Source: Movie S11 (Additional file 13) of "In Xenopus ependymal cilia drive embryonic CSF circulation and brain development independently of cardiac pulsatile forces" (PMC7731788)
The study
The authors use optical coherence tomography (OCT), a label-free cross-sectional imaging method, to film the brain ventricles of living Xenopus tadpoles, and ask what roles the heart and the cilia lining the ventricles play in cerebrospinal fluid (CSF) movement and brain development.

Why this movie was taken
It is part of the drug tests on late, stage 49 tadpoles (Xenopus tropicalis) embedded in agarose. Polystyrene microbeads were injected into the third ventricle as tracers of fluid movement. After a first recording, nickel(II) chloride hexahydrate (50 mM in artificial CSF, 25 nL), used to interfere with ciliary beating, was injected at the same place. Greyscale shows OCT signal; there is no fluorescent marker. Four stacked panels, labelled from top to bottom: before nickel chloride injection, 5 min after, 20 min after, and 180 min after with multiple washes. Scale bars 50 µm. The caption gives 30 fps, without saying whether this is the recording or playback rate; no clock is printed. Bead size and head direction are not stated for this movie.

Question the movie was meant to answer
How do the beads in the ventricles move before nickel chloride, at two times after it, and after washing, and do the panels differ?

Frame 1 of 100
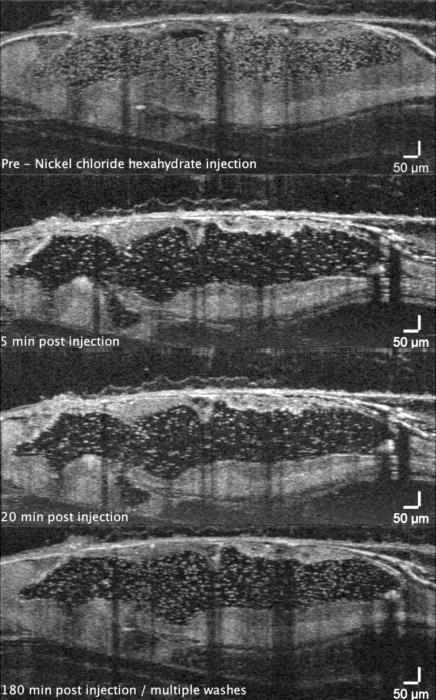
The tadpole's brain encloses a continuous set of fluid-filled ventricles, seen here in section as a long cavity between a thin roof and a thicker floor of neural tissue. The ependymal cells lining it carry motile cilia, too fine to resolve here. From other work, their dynein-driven beating moves CSF along the walls in directed streams, while the heartbeat pushes fluid to and fro through the whole cavity. Nickel interferes with ciliary beating, so the experiment asks which part of the bead movement depends on cilia and whether it returns after washing. Nickel can also affect ion channels, including those of the heart, so it may not act on cilia alone.

In all four conditions the CSF already carries beads throughout the sectioned cavity, so the tracer reaches well along the ventricles. Beads look most crowded before nickel and sparser at 5 and 20 minutes; the added fluid may have diluted them, but a shifted section plane could also contribute, since the cavity outline differs from the first recording. Tissue folds project into the lumen from roof and floor, and could locally deflect or narrow flow. The dark vertical bands are shadows beneath absorbing or scattering tissue, not bead-free fluid. One frame cannot show whether cilia are beating or the CSF is moving.

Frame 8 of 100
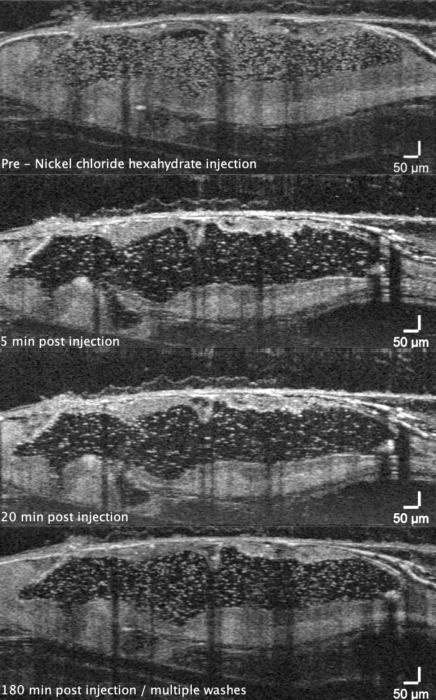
The ependyma is driving a directed CSF circulation before nickel. Beads near the roof of the midbrain ventricle travel toward the snout while beads along the floors travel toward the tail, so each chamber turns as a loop. The head end and chambers are recognised from the study's labelled mid-sagittal recordings: third ventricle, midbrain ventricle, then a roof fold at the midbrain-hindbrain boundary and the fourth ventricle behind it. Here the midbrain roof stream moves about 1.6 µm per frame and the fourth-ventricle floor stream about 3.4 µm.

At 5 and 20 minutes after nickel the loops keep their direction but are far weaker. The fourth-ventricle roof stream makes only about 0.5 µm per frame, and beads in the pocket under the midbrain roof hardly move. After washing, the midbrain loop runs fast again. Steady one-way displacement fits ciliary transport better than cardiac rocking, which should return beads to where they started.

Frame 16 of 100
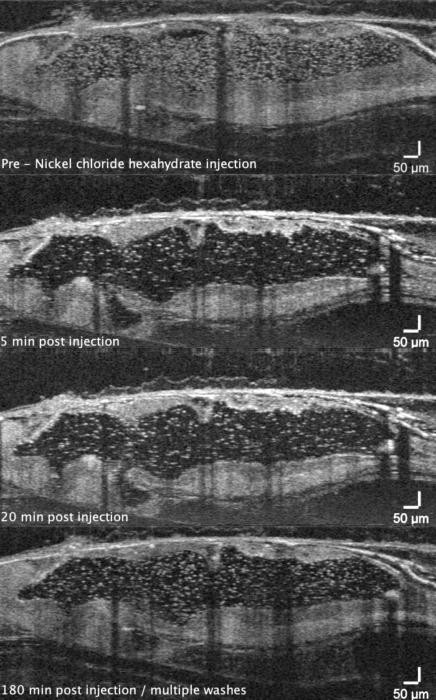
The nickel-treated CSF is not moving everywhere. At the rostral tip of the ventricles and in the pocket under the midbrain roof, almost the same bead pattern is present at the start and end of this interval. In the fourth ventricle a slow loop keeps turning. Nickel was injected into the third ventricle, so stronger ciliary block in the nearer chambers is a reasonable guess. Before nickel, and in the washed midbrain ventricle, the pattern is renewed completely over the same few frames.

The neural roof and floor stay put apart from shifts below about a micrometre in the washed animal, so bead paths are not dragged tissue motion. The washed ventricle is also more crowded than at 5 and 20 minutes. Temporary dilution by the injected fluid followed by remixing could explain that, and bead number is a separate matter from the return of flow.

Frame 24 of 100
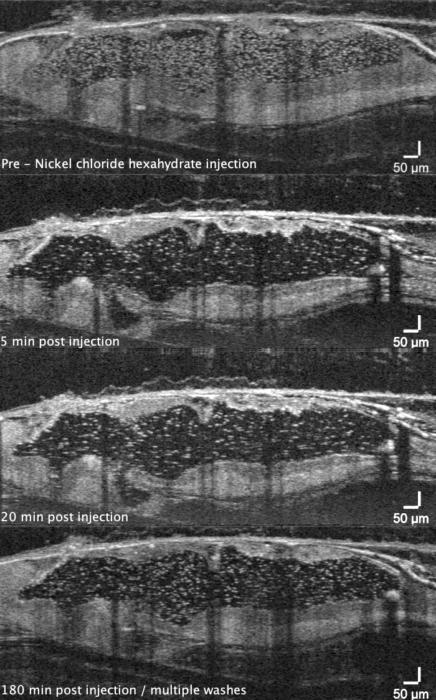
The CSF streams keep their speeds and directions. Before nickel the midbrain roof stream runs snoutward at about 1.9 µm per frame and the fourth-ventricle floor stream tailward at about 3.5 µm. After washing, the midbrain floor stream matches that floor speed, while at 5 and 20 minutes beads in the midbrain floor recess creep only about 0.4 µm per frame. The difference is in transport and is best explained by weakened ciliary driving under nickel and its return in the midbrain after washing.

More bead images look tilted before nickel and after washing than at 5 and 20 minutes, but their shape does not report speed. The scan crosses one bead in about a hundredth of a frame, too briefly for these speeds to tilt its image. The slow fourth ventricle after washing has as many tilted beads as the fast midbrain ventricle. Crowding, which merges neighbouring images, is a more likely cause.

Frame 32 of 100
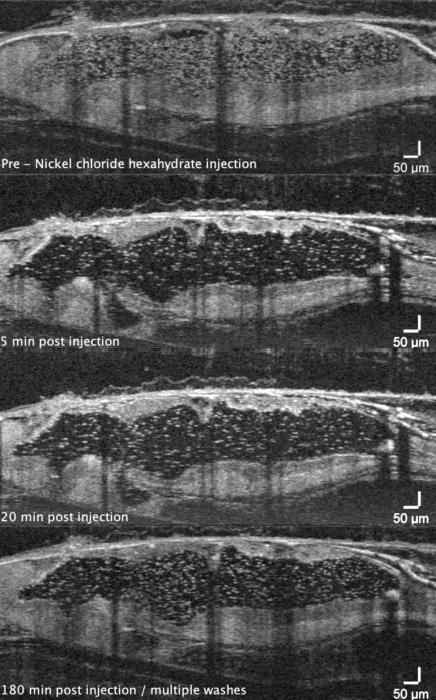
The washed animal's CSF makes one brief surge at the start of this interval. Between frames 24 and 25 the roof streams jump toward the snout together: midbrain beads move about 7 µm instead of their usual 2.5, and beads along the fourth-ventricle roof also speed up. Skin, neural roof and floor stay in place, so fluid moved and the head did not. A small body or muscle movement, or a pressure pulse from the circulation, could push the connected ventricles at once; cilia would hardly speed up everywhere within one frame.

Apart from that pulse, the washed midbrain ventricle keeps a steady tailward floor stream and snoutward roof stream, turning around a centre above the floor recess. This is the same sense as before nickel. At 20 minutes the same chamber only creeps, about 0.3 to 0.4 µm per frame. The loop's return fits recovery of ciliary beating in the midbrain, although the cilia themselves are not resolved.

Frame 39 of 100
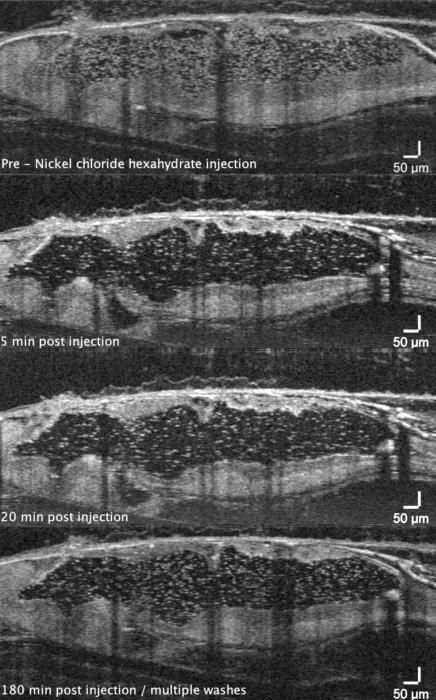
The CSF circulation is steady over this interval, with no surge. Before nickel, fluid streams tailward along the fourth-ventricle floor at about 3.9 µm per frame and returns along the roof. Under nickel the fourth ventricle keeps turning the same way, its roof stream at about 0.7 µm per frame and its floor stream at 1.4 to 2 µm. The rostral tip and the midbrain roof pocket are almost still. After washing, the midbrain loop runs at about 2 to 3 µm per frame.

That regional pattern is informative. In Xenopus tadpoles with defective cilia, flow in the rostral chambers is lost while the caudal fourth-ventricle loop slows but persists, perhaps helped by the choroid plexus there (PMC6470164). A residual loop under nickel is therefore compatible with strong ciliary block, and incompletely blocked hindbrain cilia would also fit. Beads remain spread from roof to floor in every condition, so nothing has settled out.

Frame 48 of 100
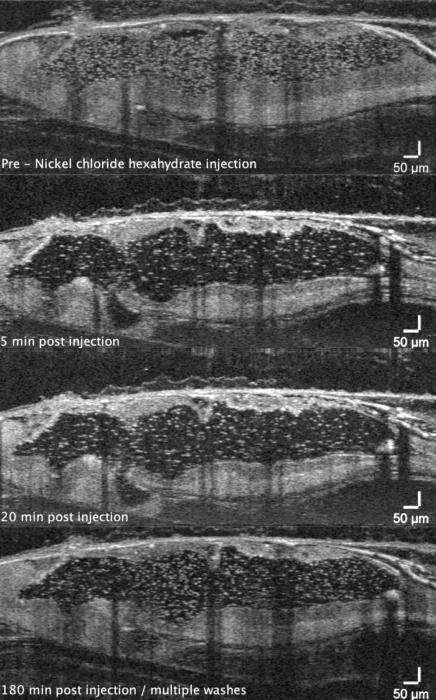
The CSF streams go on unchanged, and the nickel-treated midbrain shows the slowdown most clearly. In the pocket under its roof, just in front of the fold, compact beads keep nearly the same pattern throughout the interval. Lower in the same chamber, beads creep by about 0.2 to 0.5 µm per frame. Behind the fold, the fourth ventricle still turns slowly.

The still pocket need not mean that nickel arrested cilia just there. In untreated tadpoles the dorsal midbrain ventricle already has the slowest flow (PMC6470164), and after washing the beads in this pocket also creep at only about 0.2 µm per frame beside the fast loop below. The better sign of a drug effect is the deeper loop, which runs at a few micrometres per frame before nickel and after washing but almost stalls at 5 and 20 minutes. Bead shape may change with focus and crowding, so it adds little.

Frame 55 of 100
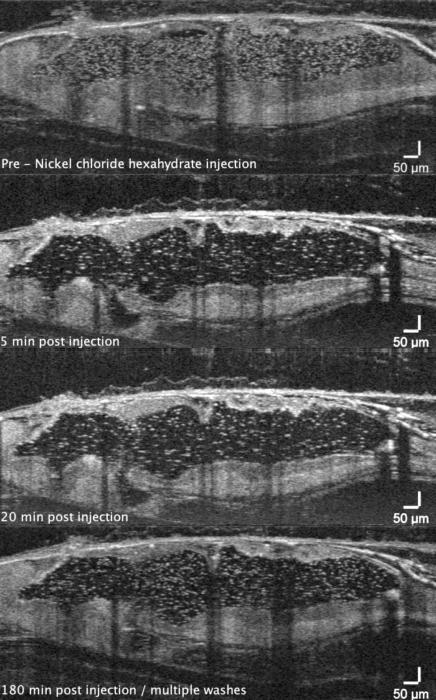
The CSF carries on as before, with recovery after washing clearly uneven between chambers. The washed midbrain ventricle turns as fast as before nickel, its roof stream at about 2 µm per frame and its floor stream at 3.2. The washed fourth ventricle stays slow: its roof stream makes only about 0.6 µm per frame, no faster than at 5 and 20 minutes. The washed third ventricle moves at an intermediate pace near its junction with the midbrain and barely at its rostral tip.

The ependyma therefore probably regained driving force first in the midbrain, or nickel lingered or spread into the hindbrain. A slightly different section through the fourth ventricle could also lower its apparent speed. The regional difference appears in bead displacement, so neither bead density nor the shape of bead images is needed to see it.

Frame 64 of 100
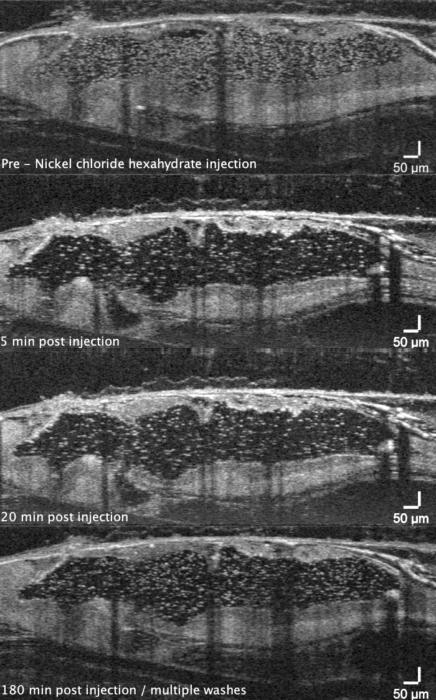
The CSF keeps its regional pattern of motion. Five minutes after nickel, a larger, rounder spot, probably a bead clump, stays almost in place above the midbrain floor recess in front of the roof fold. The smaller beads around it do nearly the same: they creep by about 0.3 to 0.4 µm per frame and keep most of their arrangement over ten frames. So the clump is not simply stuck, and the whole recess is nearly stalled.

Shelter by the recess does not explain this, because the same recess carries a stream of about 2 to 3 µm per frame before nickel and after washing. Weakened driving by the midbrain ependyma is the simplest reading. It is a slowdown and not complete arrest, since the creep still runs tailward along the floor, the direction of the untreated stream.

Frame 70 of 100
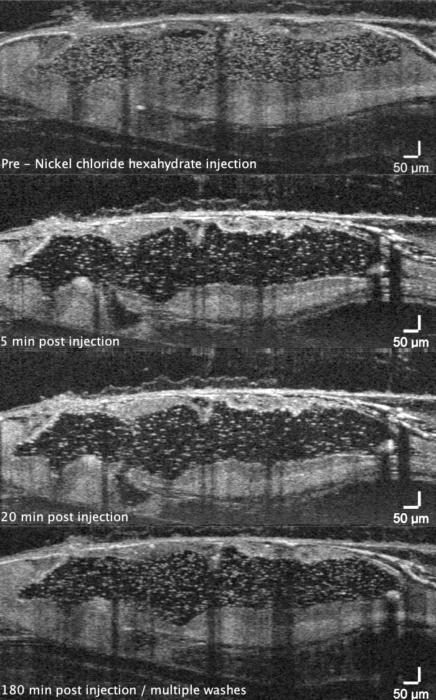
The washed animal's CSF is nudged toward the tail in the second gentle disturbance of this recording. From about frame 65 to 69 the snoutward roof streams in the third, midbrain and fourth ventricles nearly halt together, while the tailward floor stream at the front of the fourth ventricle runs a little faster. Adding this push to the steady loops accounts for both effects, and the total extra shift is only about 2 µm. The neural walls move by less than half a micrometre from frame to frame, so this is fluid shifting through connected chambers, probably from a small body movement or pressure change.

The other three recordings show no such shared push. Before nickel the loops run steadily, and at 5 and 20 minutes the fourth ventricle keeps its slow loop and the midbrain its creep. Bead distribution stays constant in every chamber, as expected for recirculation.

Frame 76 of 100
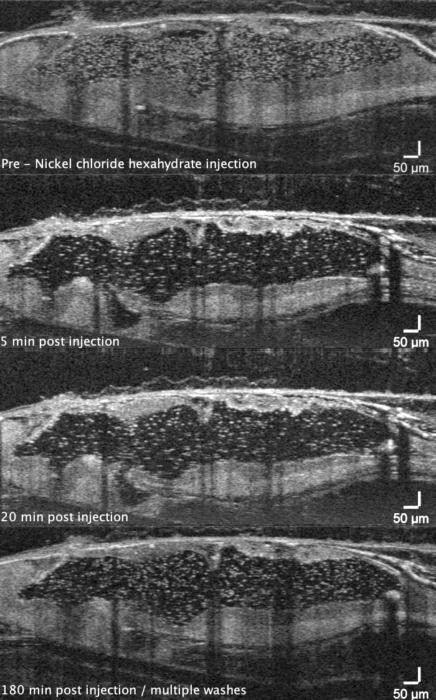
The washed animal's CSF now rebounds in a short surge. Between frames 73 and 75 the midbrain roof stream jumps toward the snout by about 6 to 7 µm per frame instead of its usual 2.5, and the third ventricle and the front of the fourth ventricle join in more weakly. The ependymal walls move by no more than about 0.4 µm, while the tissue behind the hindbrain shifts by about 1 µm at the same moment. A small trunk or muscle movement pushing CSF is therefore a plausible cause. It follows the opposite nudge of a few frames earlier, so the fluid was briefly moved to and fro on top of the steady loops.

No matching surge occurs before nickel or at 5 and 20 minutes. Beneath it, the regional contrast persists: the midbrain turns fast after washing, while the matching chamber at 20 minutes only creeps despite a similar fold and recess. Chamber shape alone does not set that difference.

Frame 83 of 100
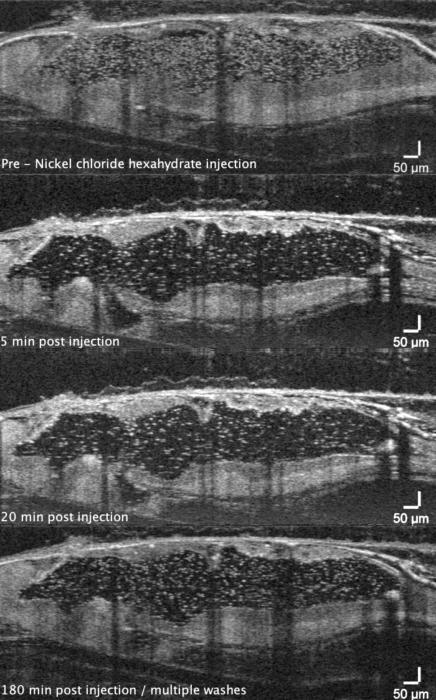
The CSF in the washed animal settles back to its steady loops. The roof stream of the midbrain returns to about 2 µm per frame and its floor stream to about 2.6, close to the speeds before the surge. Before nickel, and at 5 and 20 minutes, flow continues as in earlier frames, fast throughout before nickel and slow under it.

Many beads in the washed midbrain ventricle look softer for much of this interval. The flow does not slow to match, so this is not a weaker phase of ciliary driving. The head is shifting by about a micrometre at the time, so small movement of beads relative to the section or focus could be the cause. Beads before nickel show no comparable sustained softening. Beads stay spread from roof to floor in all conditions, with no settling or emptying.

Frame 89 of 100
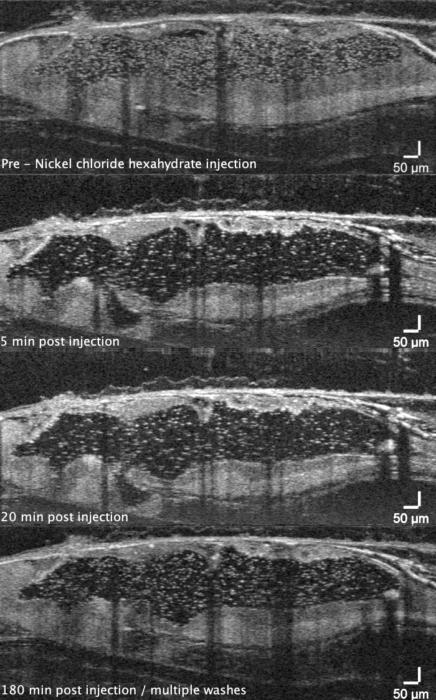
The washed animal's CSF surges again, this time along the whole ventricular system. Between frames 88 and 89 the midbrain roof stream moves about 8 µm toward the snout, the fourth-ventricle roof stream about 3 µm instead of about 0.5, and part of the tailward stream on the fourth-ventricle floor is briefly halted or reversed. The neural walls shift by about half a micrometre at most. One push on the shared fluid explains these changes together. Surges at frames 24, 73 and 88 are unevenly spaced, so they do not look like a regular heartbeat; small body movements are my guess.

Bead images in the washed midbrain are crisp again, so the softening was passing. At 20 minutes no surge occurs, and the midbrain there still only creeps. Many of its beads look compact as well, so compact images do not distinguish a moving chamber from a stalled one.

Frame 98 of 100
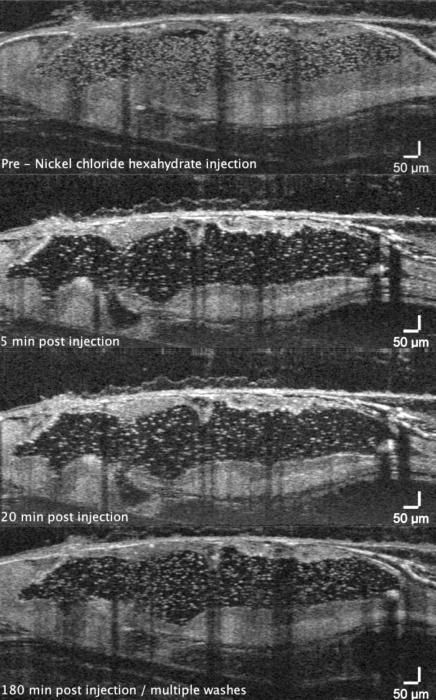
The washed animal's CSF recoils from the surge at once: between frames 89 and 90 the roof streams nearly stop or reverse, then the steady loops resume. The jump around frame 97 is not biology, because the washed recording there repeats frame 87.

The regional pattern still holds. The midbrain roof stream moves about 2 µm per frame before nickel and 1.8 after washing, whereas the midbrain floor recess creeps by about 0.3 µm at 5 and 20 minutes. If 30 fps is the recording rate, that is roughly 200 µm/s against 30. A micrometre-sized bead would diffuse only a micrometre or two over the whole movie and with no preferred direction, so these directed streams are flow. Nickel thus slows circulation strongly without stopping it, and the midbrain loop is fast again after washing. Ciliary block and recovery are the likely cause, but nickel's other targets are not excluded.

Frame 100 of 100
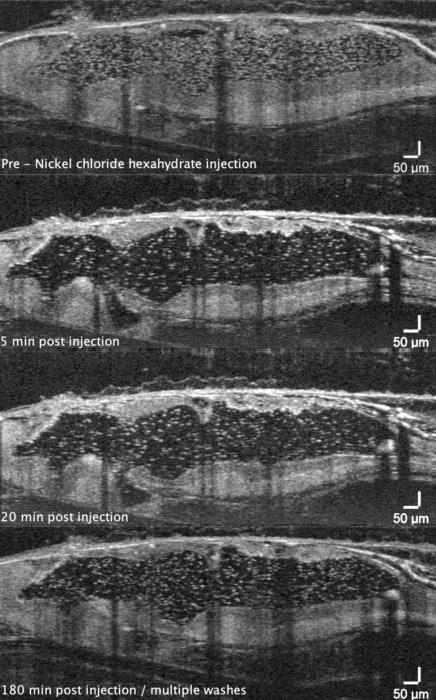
The CSF ends the movie as four different states of the same circulation. In these last frames the loops before nickel still run, with beads on the fourth-ventricle floor moving tailward at about 4 µm per frame. At 5 and 20 minutes the rostral tip and midbrain roof pocket are nearly still while the fourth ventricle turns slowly. After washing, the midbrain loop runs near its original speed and the fourth ventricle remains slow. No surge or settling appears.

Bead abundance differs too, sparser at 5 and 20 minutes and denser before nickel and after washing, probably through dilution by the injected fluid and later remixing. Dilution would not by itself slow each bead, so the loss of speed is a separate effect. Weakened ciliary driving, partly restored by washing, explains it best. A vehicle-only injection would still be needed to exclude an effect of injection itself.

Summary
The tadpole's ependymal cilia drive CSF around the brain ventricles, and the beads trace this as directed loops: toward the snout along the roof and toward the tail along the floor. Each panel is a separate short recording of 100 frames, about 3.3 s if 30 fps is the recording rate, so the treatment comparison lies between panels. Before nickel, beads move fast in every chamber, with typical speeds of about 2 µm per frame in the third and midbrain ventricles and 3 in the fourth. At 5 and 20 min the loops keep their direction but fall to about 0.3 to 0.4 µm per frame in the rostral chambers and 0.8 in the fourth ventricle; the rostral tip and the midbrain roof pocket are nearly still. At 180 min after washing, the midbrain loop is back to about 2 µm per frame, while the third and fourth ventricles stay slow, at about 0.4 to 0.5.

The flow is steady apart from brief shared pushes in the washed recording (about frames 24–25, 65–69, 73–75 and 88–90), when CSF shifts along the ventricles while the neural walls barely move. Their uneven timing suggests small body movements more than a heartbeat. The jump at frame 97 there is a repeated frame.

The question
The panels do differ. Nickel slows bead circulation about 3-fold in the fourth ventricle and 5- to 6-fold in the rostral chambers, and washing restores it mainly in the midbrain. The direction of the loops does not change. Tadpoles with defective cilia also lose rostral flow while the caudal fourth-ventricle loop persists more weakly (PMC6470164), and in the study's vanadate recording the beads slow and partly recover too. In the study's stage 46 cardiac ablation recording, circulating bead paths persist after blood flow stops. Ciliary inhibition with partial recovery is therefore the best explanation, although cilia are not resolved, section planes may differ, and there is no vehicle-only injection. Beads are also sparser at 5 and 20 min, probably by dilution. Bead shape does not report speed.

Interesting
1. A dark lens in the roof over the midbrain ventricle before nickel lies where, in the other recordings, a pocket of slow beads sits in front of the fold. It may be a bead-free, poorly stirred corner of that ventricle, since the dorsal midbrain ventricle normally has the slowest flow (PMC6470164); a vessel is less likely, because its signal does not flicker as the flowing CSF does. Confidence is moderate to low; volumetric OCT would tell.

2. A dark pocket in the floor tissue, clearest at 5 and 20 min, is also present before nickel and after washing. It is therefore more likely a ventral recess of the third ventricle cut by the section than damage or swelling caused by nickel. Confidence is moderate; volumetric OCT would test it.

3. A wavy layer stands off the head surface at 5 and 20 min. A similar line runs along the upper edge of the washed recording, and the recording before nickel is cropped close to the skin, so the layer cannot be tied to nickel. Lifted agarose or mucus is likely; a wider field would settle it.

